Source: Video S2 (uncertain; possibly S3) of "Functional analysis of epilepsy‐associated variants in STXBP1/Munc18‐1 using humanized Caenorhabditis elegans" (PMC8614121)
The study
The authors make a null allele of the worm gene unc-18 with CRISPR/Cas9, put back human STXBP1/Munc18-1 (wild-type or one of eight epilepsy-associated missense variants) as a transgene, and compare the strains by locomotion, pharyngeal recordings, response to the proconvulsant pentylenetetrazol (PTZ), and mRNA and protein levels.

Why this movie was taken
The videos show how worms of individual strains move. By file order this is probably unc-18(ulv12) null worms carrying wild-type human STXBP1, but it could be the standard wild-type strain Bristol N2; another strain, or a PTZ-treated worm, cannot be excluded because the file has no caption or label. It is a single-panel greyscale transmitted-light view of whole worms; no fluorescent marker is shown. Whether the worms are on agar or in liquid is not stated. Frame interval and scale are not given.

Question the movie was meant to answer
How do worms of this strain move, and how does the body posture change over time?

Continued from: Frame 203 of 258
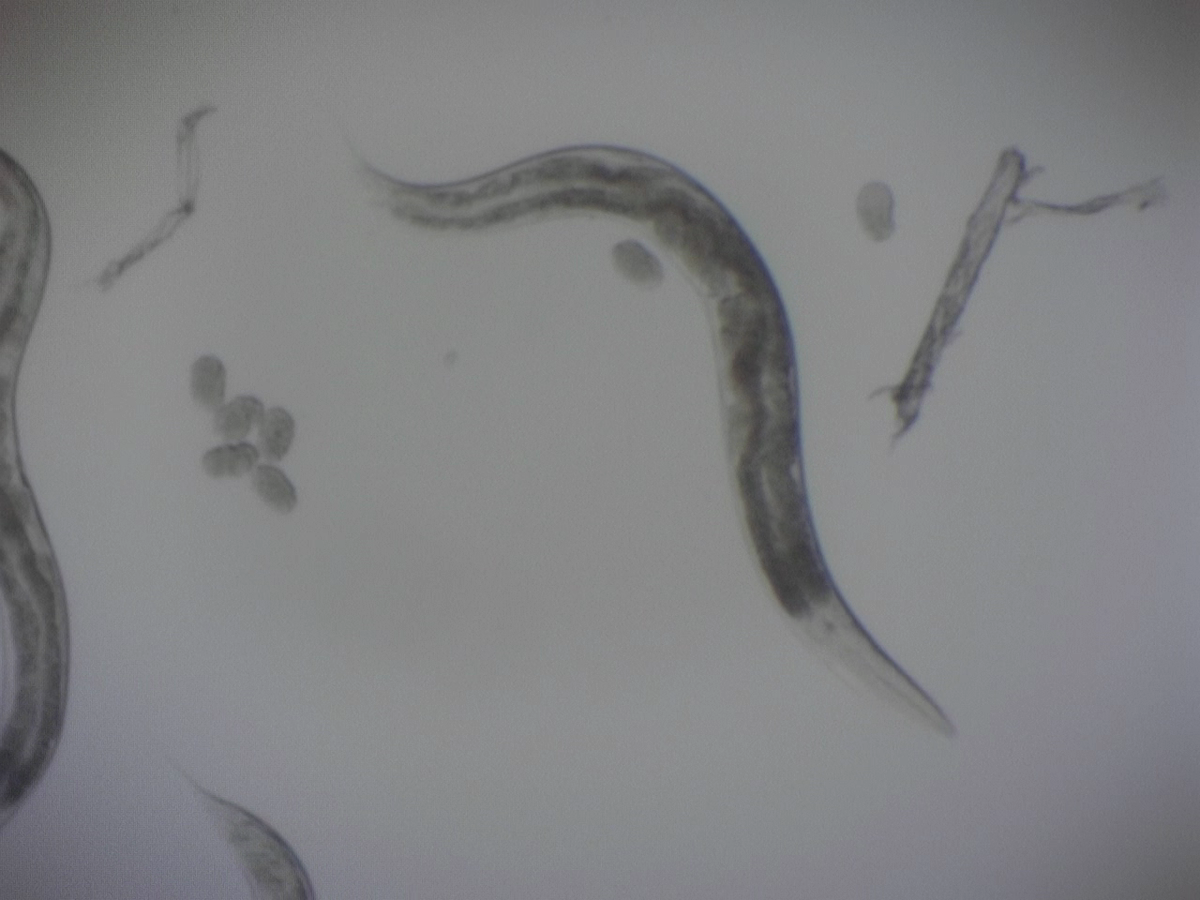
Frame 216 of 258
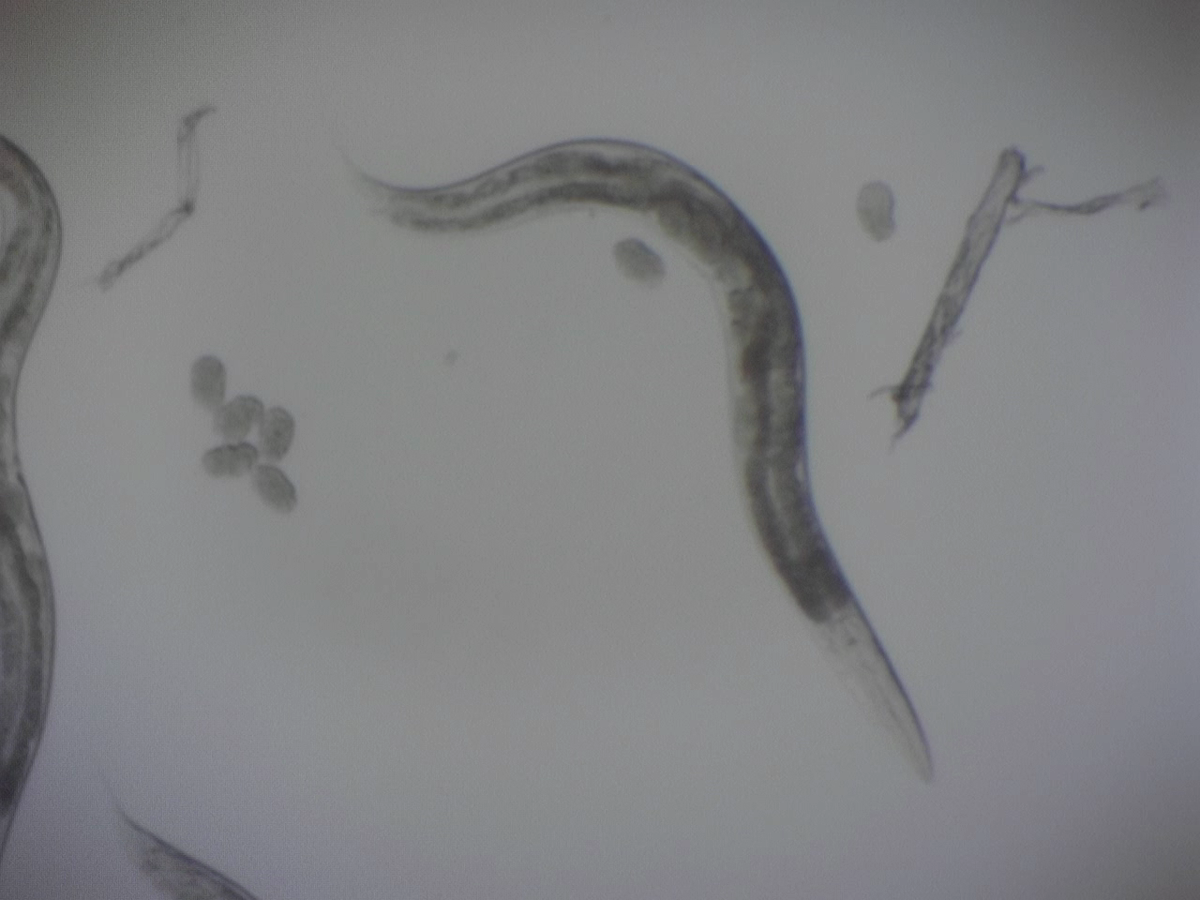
The worm now undoes its dorsal head stroke in one smooth ventral swing while passing the dorsal bend tailward. After a brief extension the head comes inward steadily without checking, and the neck straightens; the dorsal bend that stood where pharynx meets intestine slides back by more than a body width into the anterior midbody, weakening somewhat. Probably ventral head and neck muscle takes over while more posterior dorsal muscle takes up the bend, as in a propagating body wave. A purely passive unbending would fade in place, so this favours active or stretch-coupled transmission along the body.

The head stays long and narrow and does not bob. This is the same pairing seen in the earlier smooth ventral stroke: when the head alternates cleanly, the bend can spread back. The smoothness also shows that drive to the head is not always pulsed.

The whole body shifts outward, and midbody landmarks move mainly sideways past still eggs, so the small forward slip I noted last time is not sustained by the rear half. The tail barely moves.

The neighbour's two visible curves shift in opposite directions, as bending would produce. The third worm's tail swings sideways and straightens, so all three animals remain active.

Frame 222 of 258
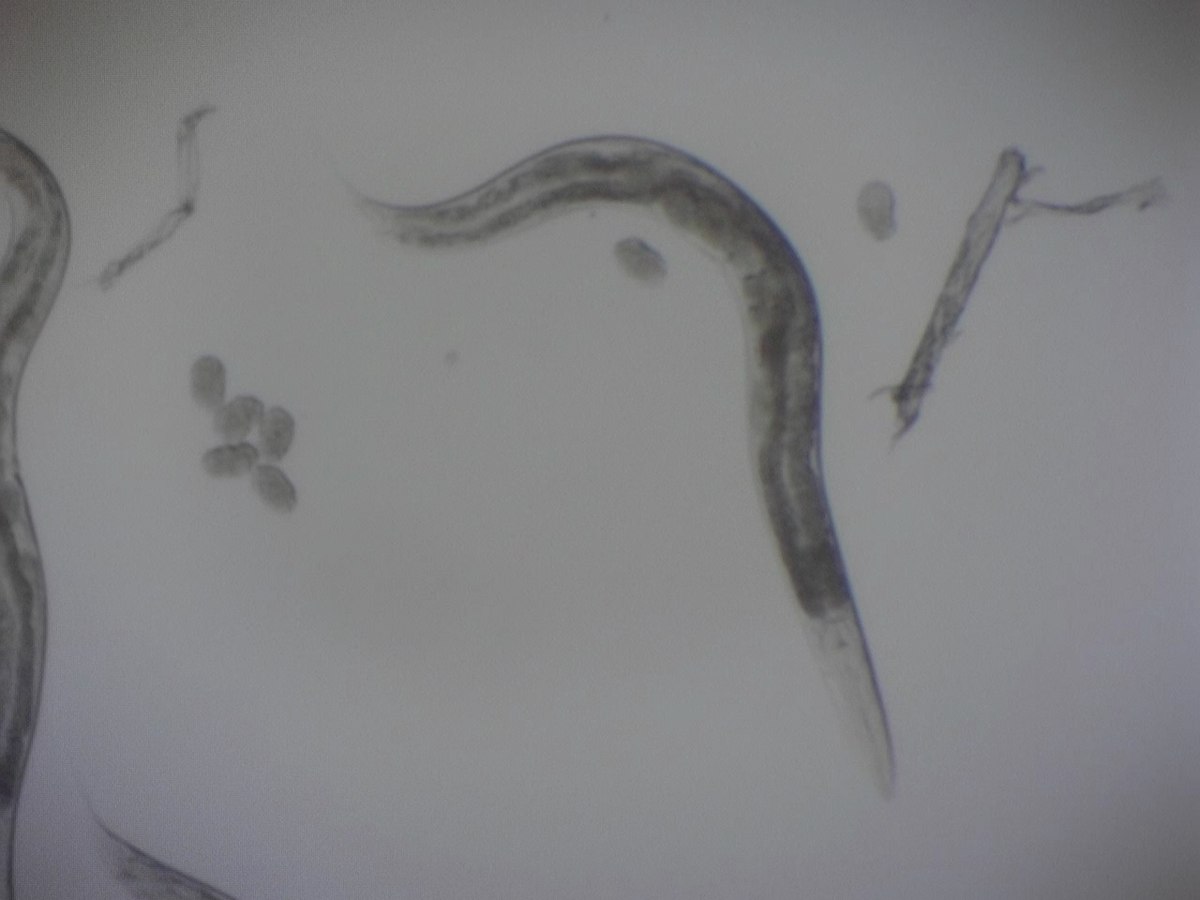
The worm carries the same ventral stroke further and now tightens its ventral bend rather than only relaxing the neck. The head keeps sweeping inward at a fairly steady pace while the tail, nearly still in the previous interval, also draws in and the midbody pushes outward. Passive unbending would not deepen the midbody arch, so active shortening of ventral midbody muscle is now the better explanation, probably with GABA release relaxing the dorsal side.

The neck is almost straight, and the dorsal curve has moved a little further back, to nearly two body widths behind the pharynx, while losing strength. It thus squeezes the ventral bend from the front without replacing it. Elastic recoil may contribute where the dorsal curve is fading.

The front of the intestine stays almost in place along the body's path, and midbody landmarks slip slightly tailward past still eggs. As in the earlier ventral strokes, the bend yields no forward thrust, and no wave travels into the tail, which keeps its dorsal curve. The head remains extended, without bobs.

The neighbour's curves keep shifting in opposite directions, and the third worm's tail slides sideways and slightly tail-first.

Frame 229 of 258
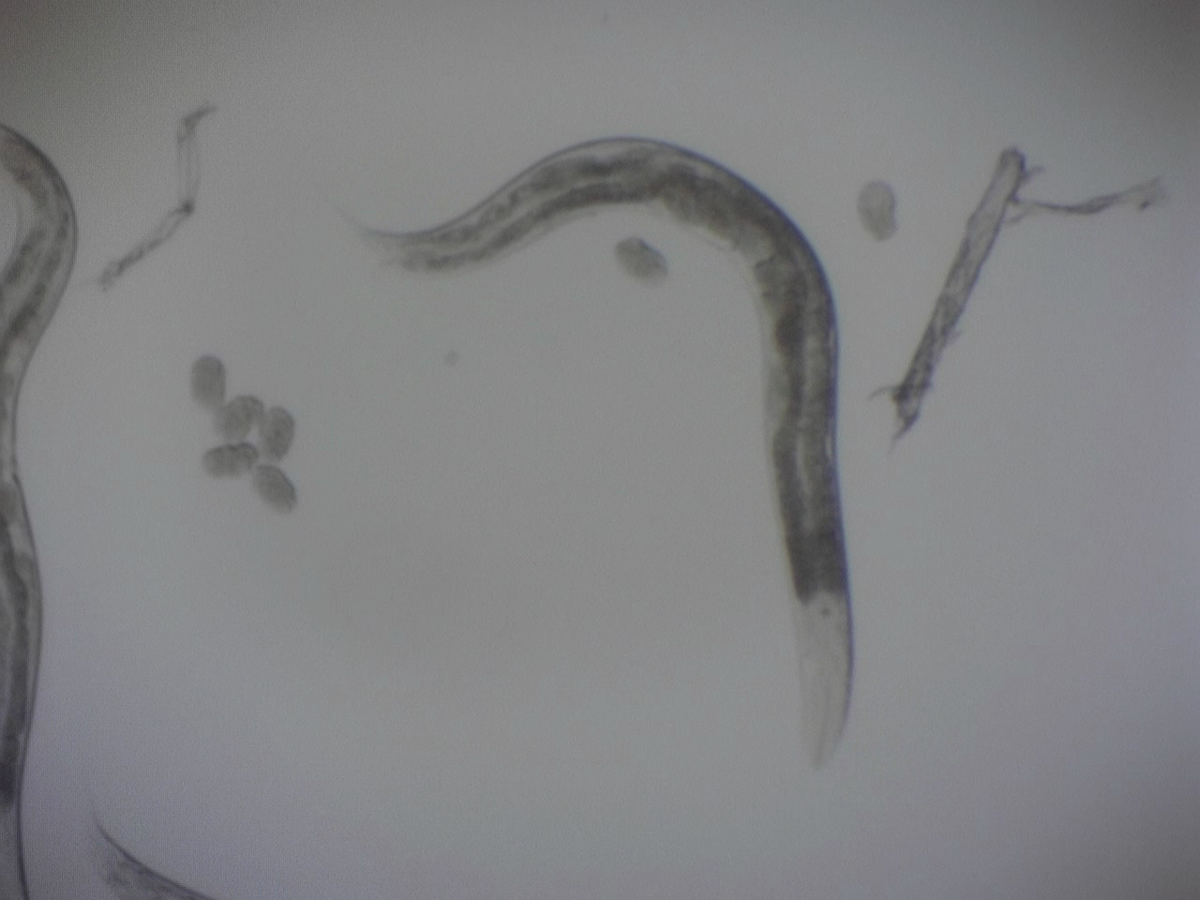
The worm pushes its ventral stroke past straight and then retracts its head, so the tip hooks toward the inside of the C. The head swings inward slowly, almost stalls, then curls ventrally in a quick final phase in which it also shortens by about a sixth, widens and pulls the grinder back toward the intestine. Elastic unbending should stop near straight, so ventral head muscle is probably contracting under fresh cholinergic drive; the shortening suggests that dorsal head muscle contracts as well, the ventral side winning at the tip. Bobbing thus resumes as the smooth stroke ends, as it did after the previous one.

The midbody moves outward while the tail is drawn inward, still dorsally curved, so the ventral arch tightens again without sending a wave into the tail. The dorsal curve left in the anterior midbody fades where it stands. The front of the intestine slips tailward by roughly a sixth of a body width past still eggs, and the slip dwindles toward the rear, as expected if the front half is drawn back.

The neighbour's two curves keep shifting in opposite directions, while the third worm's tail withdraws slightly, so its tail-first slide was not sustained.

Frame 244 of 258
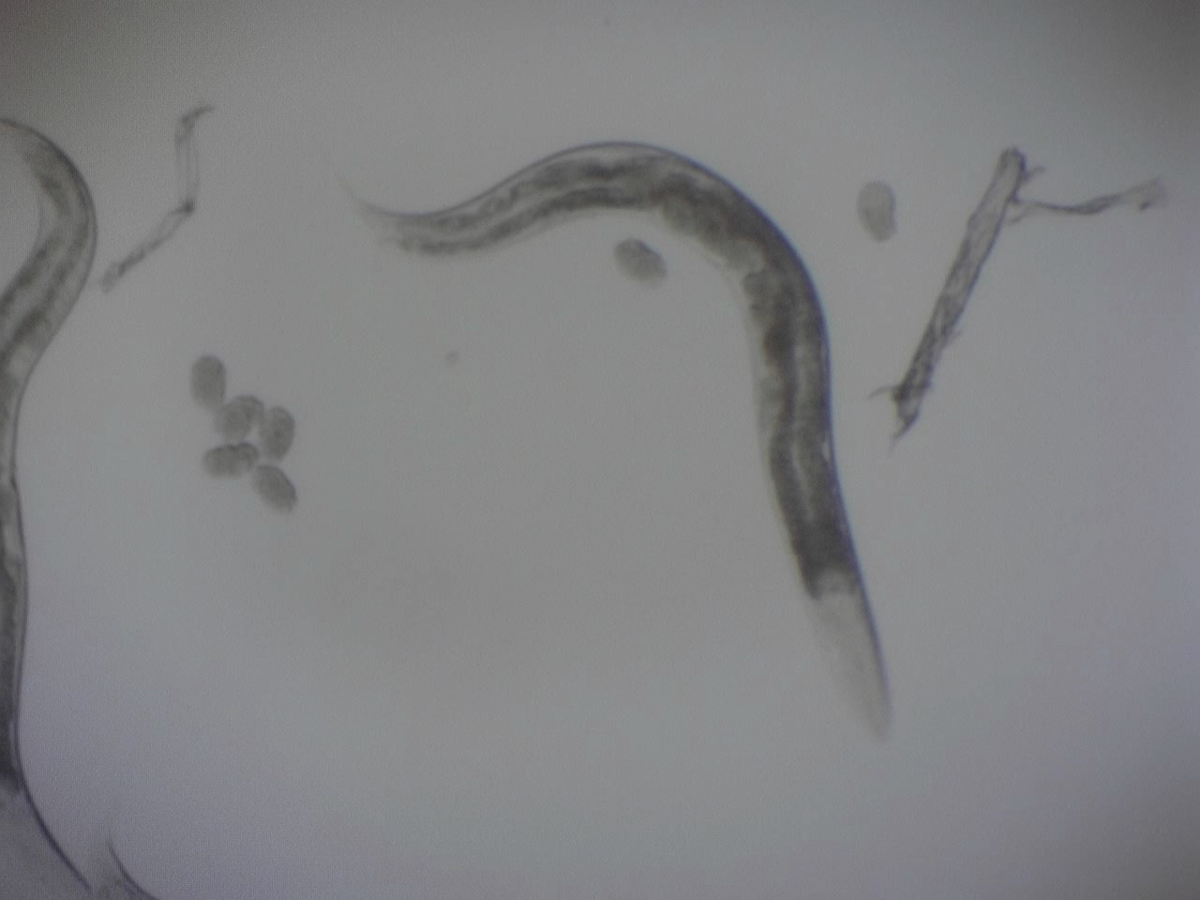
The worm reverses its ventral head stroke and bobs again, unhooking the tip and swinging toward a new dorsal bend. After a brief hold in which the head is at its shortest, it sweeps outward and lengthens by about a fifth, nearly stalls, then in a quick last step swings further while retracting and widening as the grinder blurs against the intestine. Dorsal head and neck muscle is probably being recruited as the ventral side relaxes, with a late burst on both sides causing the retraction. The outer edge stays fairly sharp, so defocus explains little of the change.

The front of the intestine first moves headward by about a seventh of a body width, then loses more than that gain in the last step, rising and falling with head length while the posterior body stays put. These shifts are the front end stretching and contracting. The tail swings outward, the midbody shifts inward and the ventral arch opens a little, repeating the posture change of earlier dorsal strokes without lasting thrust.

The neighbour's head bends into view as its anterior curve shifts, approaching the third worm's tail. That tail withdraws further, though whether they touch is unclear.

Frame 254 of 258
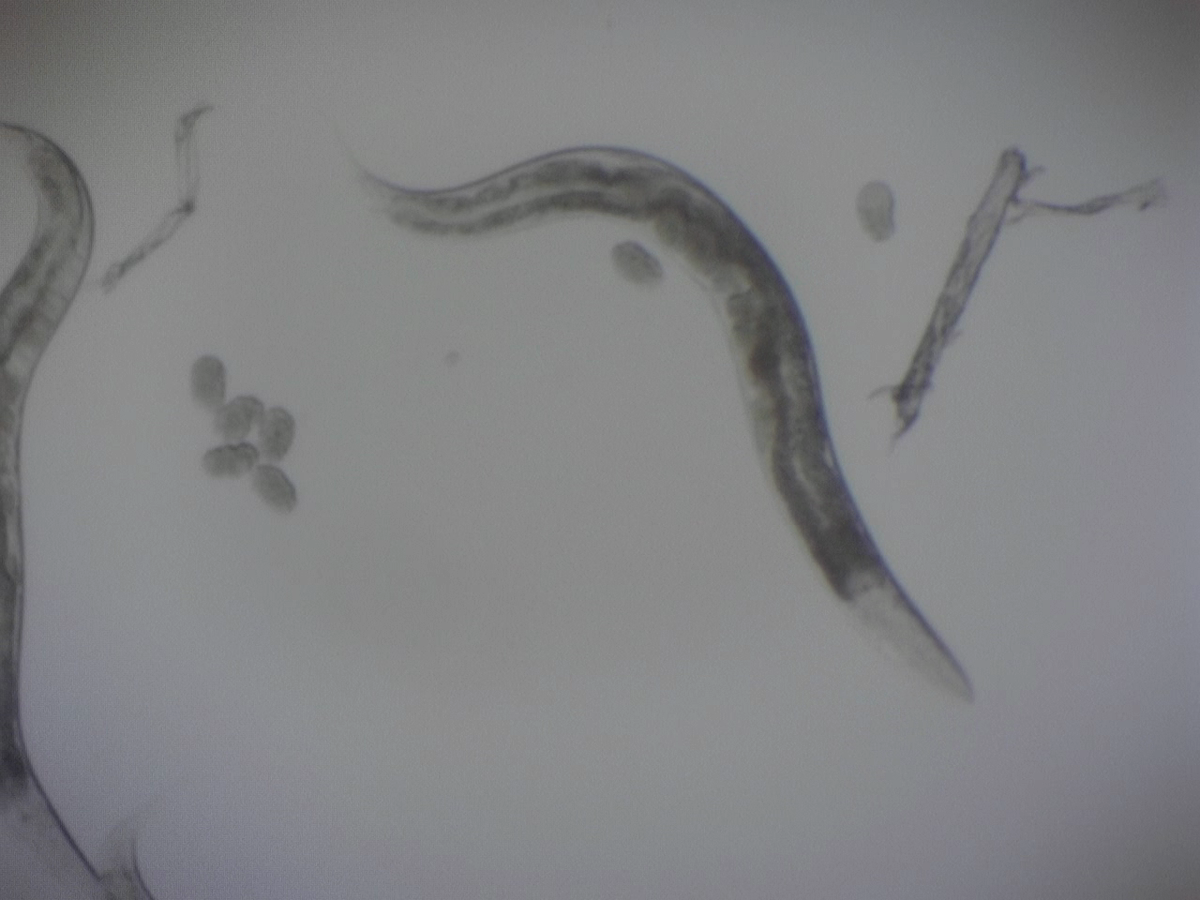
The worm continues its dorsal stroke, extending and then retracting its head while opening the ventral arch. After a quick first sweep, in which the head lengthens by a tenth and narrows, it shortens again by about a seventh and widens, with its tip tilted further dorsally and the grinder drawn toward the intestine. This is another bob, so head muscle on both sides probably contracts while a dorsal bias persists. A shallow dorsal curve runs from the neck into the anterior midbody; part of it is left from the previous stroke, so it is not all fresh backward spread.

The tail swings dorsally as the midbody moves inward, repeating the earlier recoil. The front of the intestine moves headward by about a third of a body width as the head extends, then gives back more than half as it retracts, so lasting progress is small. The worm alternates head bends readily but has not reversed its midbody bend. This shows some working neuromuscular transmission, not the strain.

The neighbour barely changes, while the third worm's tail tip shifts sideways beside its head.

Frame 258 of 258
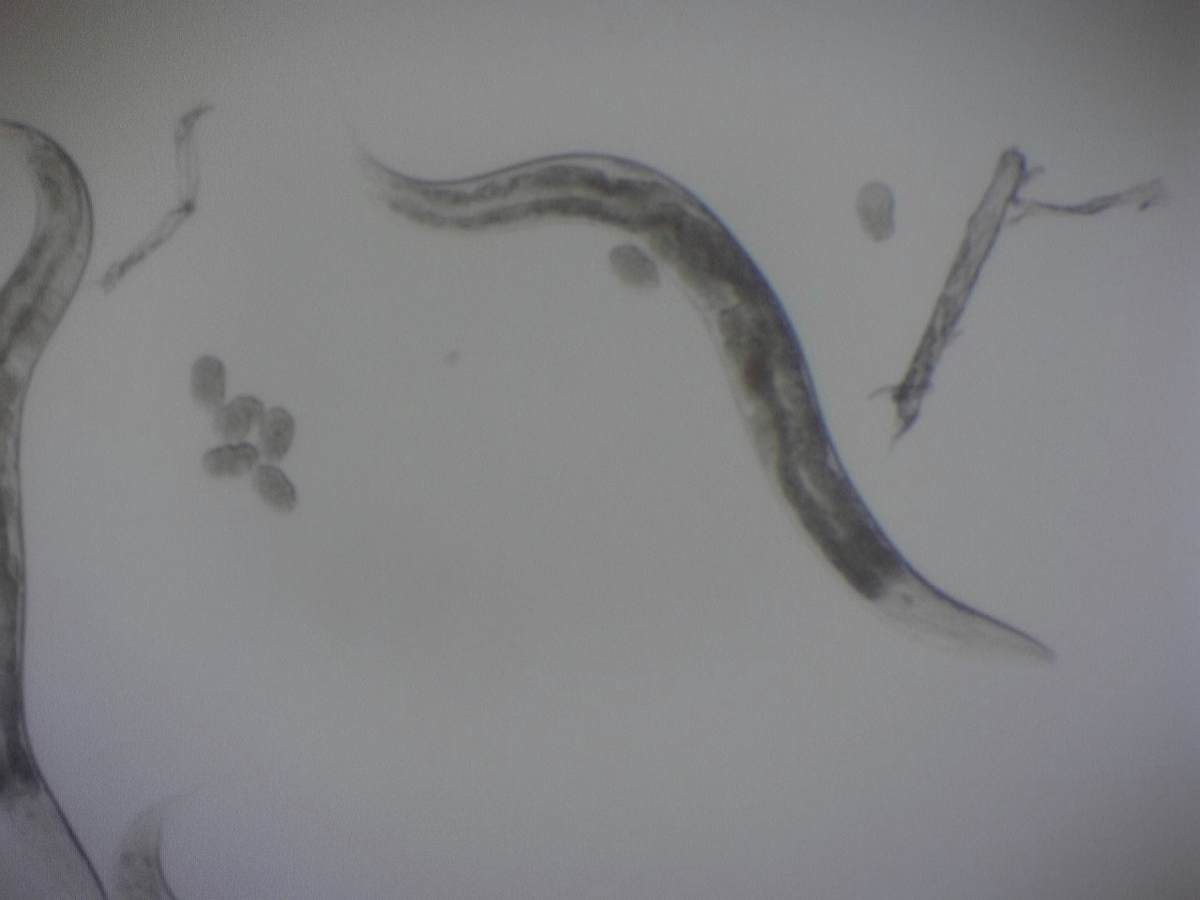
The worm drives its dorsal stroke further, fastest partway through, bringing a clear dorsal bend to the pharynx-intestine junction. The head sweeps outward, lengthens and narrows as the grinder sharpens, so it is re-extending from its last retraction. Dorsal neck muscle is probably still shortening under cholinergic drive, with GABA release relaxing its ventral partner.

The ventral arch opens as midbody moves inward and the tail curves further dorsally. The front of the intestine moves outward and headward, by about a sixth of a body width along the body, and landmarks behind it follow less and less. The dorsal curve reaches into the anterior midbody but leaves most of the ventral bend unreversed.

Across the movie, this worm alternates head and neck bends, passes some of them a short way back, and repeatedly retracts its head, yet gains little ground. Its motor circuits therefore probably release transmitter. Because head bobs over a nearly still rear are scored as PTZ-induced seizure-like movement in other work (PMC6200019), a drug-treated worm is a serious possibility; a single unlabelled animal cannot establish strain, treatment or rescue. The neighbour barely changes, while the third worm's tail moves further into view.

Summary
*C. elegans* bends when cholinergic motor neurons contract muscle on one side while GABAergic neurons relax the other. UNC-18, or human STXBP1 replacing it, supports the vesicle fusion that releases both transmitters. The worm began in a deep ventral C (frame 1). Its head swung dorsally by frames 20–23, partly reversed by 40, then swung dorsally again. By 78 the tail had changed from ventral to dorsal curvature, which it kept. The head and neck returned ventrally during 123–148, swung dorsally again around 171–203, reversed at 216–229, and made a final dorsal stroke at 244–258. In both smooth ventral strokes the dorsal bend passed from the neck into the anterior midbody, roughly a tenth of the body length, and faded there (about 113–145 and 198–229). Midbody ventral curvature deepened and relaxed but never became dorsal; from 1 to 258 it became shallower and concentrated farther back. Throughout, the head also bobbed: it shortened by about 5–25% and usually widened, then re-extended, some eighteen times. Small slips past the eggs largely cancelled, leaving the rear half about a fifth of a body width forward. Two other worms also moved at the field edges.

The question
Partly answered. This worm moves by head and neck bends and repeated head bobs, with tail and midbody adjustments, and makes little progress. Its posture changes from a deep C (frame 1), through an intermediate S (78) and a straight head and neck (148), to a shallow S (258). Frames 171–184 and 216–258 show the alternation and bobbing best. It is not paralysed, so transmitter release probably works in these circuits. The movie cannot establish strain, treatment, speed, bend rate or rescue: there is no label, time scale, distance scale or control. Head bobbing over a nearly still rear raises the possibility of PTZ treatment but does not prove it. Sideways slipping suggests a liquid film.

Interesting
1. The head shortens and widens together, keeping its estimated volume within about 5%, as the grinder is drawn toward the intestine (for example 1–8, 87–95, 165–170, 227–232, 250–254). I am fairly sure this is longitudinal contraction rather than out-of-plane tilt. It matches the head bob, an extension and retraction of the pharyngeal region scored as PTZ-induced seizure-like activity (PMC6200019); loss of dorsal–ventral reciprocity would be a plausible cause. Compare labelled strains with and without PTZ, imaging calcium in dorsal and ventral head muscle.

2. Bobbing stops during the two smooth ventral strokes (about 123–148 and 205–226), just when the dorsal bend travels back, trailing the neck by some 11–12 frames. Moderately sure of the pairing, from two strokes only. Clean alternation in the head may be needed to pass a bend on. Track curvature and head length together in many worms.

3. Slips with each stroke are mostly confined to the front half: the front of the intestine moves by up to a third of a body width while the body behind midbody hardly moves. Stretching, contraction and bending of the front explain most of this; the whole-body forward steps at 40–47 and 184–203 are the exceptions. A pale strip between two darker bands of posterior intestine is visible from 78 onward, probably the gut lumen, so it is no sign of late body roll.

